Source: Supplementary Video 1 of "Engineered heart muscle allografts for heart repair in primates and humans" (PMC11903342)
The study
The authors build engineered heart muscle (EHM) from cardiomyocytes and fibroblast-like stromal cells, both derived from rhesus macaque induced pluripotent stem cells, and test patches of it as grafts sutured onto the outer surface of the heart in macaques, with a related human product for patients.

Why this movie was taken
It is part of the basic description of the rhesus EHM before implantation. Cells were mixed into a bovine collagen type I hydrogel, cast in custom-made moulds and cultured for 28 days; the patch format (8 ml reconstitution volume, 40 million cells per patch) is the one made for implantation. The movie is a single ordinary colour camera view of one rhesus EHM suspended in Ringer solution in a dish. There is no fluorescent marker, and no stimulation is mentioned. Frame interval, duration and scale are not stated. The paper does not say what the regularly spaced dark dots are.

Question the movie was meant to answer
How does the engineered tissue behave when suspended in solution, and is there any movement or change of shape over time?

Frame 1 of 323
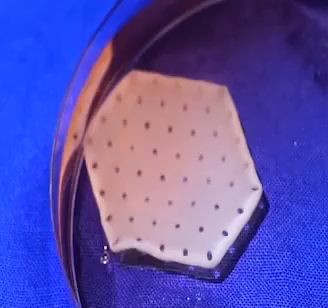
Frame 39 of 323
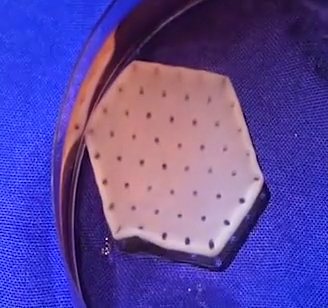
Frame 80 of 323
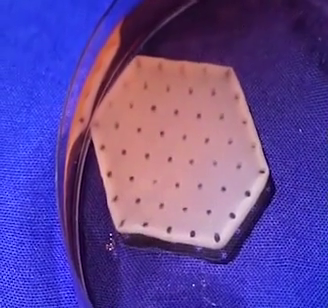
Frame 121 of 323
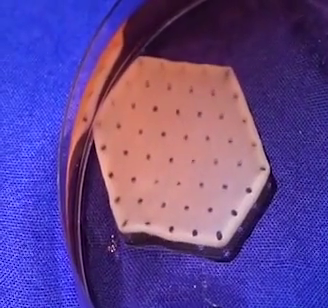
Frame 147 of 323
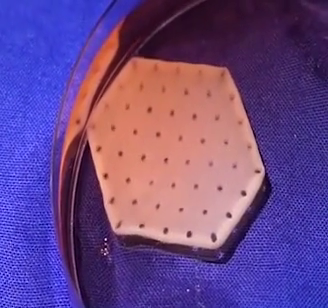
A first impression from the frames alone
Shortening visits the edges one after another in a fixed order, once per cycle, instead of the patch beating all at once. Seen: by the notes' hole-spacing timings, the wall-side edge, the edge opposite the curl, the far corner, the far side and the curled corner take turns in that order in every cycle, and the centre strains least. A well-coupled engineered muscle is expected to contract nearly together at a slow beat rate. Known: re-entrant waves occur in cardiac tissue and keep returning without a pacemaker. Inference: a wave may be turning about the centre, or about the perforations, which could act as obstacles. A one-way path from a pacemaker or a travelling mechanical bend could also give this order. It matters for the graft because a circulating excitation would be a rhythm property already present before implantation.

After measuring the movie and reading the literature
Beat seems to circle the heart patch
In one movie of one lab-grown monkey heart-muscle patch, shortening did not happen all at once: in 9 of 9 beats its timing ran once clockwise around a point near the middle, as a self-circling wave would do, but bending of the patch could also imitate this and electrical activity was not recorded.

Two things could not be tested from this movie and limit everything below: electrical activity, and out-of-plane motion. The evidence is one patch in one movie.

What is seen. The patch beats every 33 frames but does not shorten as one. Mean hole spacing barely changes (SD 0.33%) because some regions shorten while others lengthen. The first reader's order is right: wall-side edge, top edge, far corner, far side, curled corner, then up the left edge to the start. It is uneven, since far corner, right side, lower edge and curled corner come within about 10 frames. Strain is least near the middle and lower right. Following the timing round three nested loops gains exactly one beat each time, in 9 of 9 cycles, with filtered or unfiltered data and with four other timing markers. Leaving out any hole preserves this in 46 of 47 cases, and camera motion plus jitter gives it in 0 of 300 simulations.

What it may mean. A one-way sweep should return to zero round a closed loop. With in-plane contraction only, 0 of 2,400 non-rotating simulations gave the triple winding. Fitted to the hole motion, a clockwise rotor ranks first in all three whole-patch variants and predicts held-out holes better than sweeps or a synchronous beat: 0.58 against 0.24 in-plane, 0.57 against 0.44 with bending.

What speaks against it. The patch is curled and viewed obliquely, and bending can imitate the winding: up to 28% of non-rotating simulations when bending is strong. Most of the strain variation, 81%, is a standing pattern. Matching both winding and standing share favours a rotor about 7 to 1, or 4 to 1 with strong bending only; these odds depend on my assumed ranges. Interior-only fits with bending tie, the tilt-resistant axis winds only at the perimeter, and the weak second harmonic does not wind consistently.

I put a rotating contraction wave at about 68%, and electrical re-entry, which is inferred, at about 55%. Phase-locked pacemakers would look the same. Pinning to a perforation is untested.

The paper says only that spontaneous contractions can be seen. I found no spatial timing of an unimplanted patch in the passages, figures or review file examined. The nearest opened work shows spirals by motion imaging in drug-treated human iPSC sheets and spontaneous circulating waves in tissue rings. If confirmed, this would be a new case of a known kind: an unpaced, implant-format primate patch. The paper reports no arrhythmia in grafted macaques.

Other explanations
1. One-way wave from one or more pacemakers, plus bending of a curled patch seen about 35 degrees off-axis (lattice shape). For: with bending 1-3 times the in-plane motion it gives the triple winding in 125-166 of 600 simulations; a large standing component is present; interior fits tie. Against: lower held-out prediction; 1.1-1.3% matched winding and standing share, against 9.2% for a rotor. About 27%.
2. Synchronous beat with passive bending or rocking. For: 81% standing share. Against: 0 of 1,800 simulations match; held-out R2 0.14-0.21. About 3%.
3. Camera motion, sloshing or tracking error. Against: camera null 0 of 300, colour trackers agree, leave-one-out holds 46 of 47. Sloshing was not modelled separately; the regular 33-frame rhythm argues against it. About 2%.
4. Within the rotating-wave reading: weakly coupled pacemakers locked in a ring of delays. Same strain map, cannot be separated here; about 13% of the 68%.

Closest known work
Nearest: PMC5715012 (passages opened): 3D hiPSC cardiac tissue sheets, spiral re-entry seen by motion imaging, after an IKr blocker; before the drug, one-way waves. Same: spiral read from contraction in engineered tissue. Left as new here: no drug or pacing mentioned, rhesus cells, an implant-format perforated patch; but without their electrical recording.
PMC7070090 (passages opened): spontaneous, lasting re-entrant waves in hiPSC tissue rings, calcium imaging. Differs: ring round a pillar, 2-4 Hz.
PMC4452796 (passages opened): re-entry in some neonatal rat monolayers. Differs: 2D, rat, fast.
PMC13710728 (passages opened): rotors in human EHT after long-QT conditions or cryoinjury. Differs: provoked, voltage/calcium mapping.
PMC10604593 (passages opened): review; rotating waves pin to small heterogeneities.

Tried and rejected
- First tracking script gave no output; rewritten. Far row dropped as too blurred.
- Triangle phase map noisy at low strain; replaced by per-hole strain.
- Uniaxial test meant to remove tilt: inconclusive inside the patch.
- Fits allowing negative contractility: not decisive and incompletely optimised; replaced by non-negative fits and held-out prediction.
- Second harmonic as an independent winding test: did not support a clean rotation.
- My earlier statements that timing takes all values, that 2,000 trials were run, and that bending mimics in 10-25% are corrected: standing share 81%, 2,400 trials, and up to 28%.
- Conduction speed not claimed: no frame rate or scale.

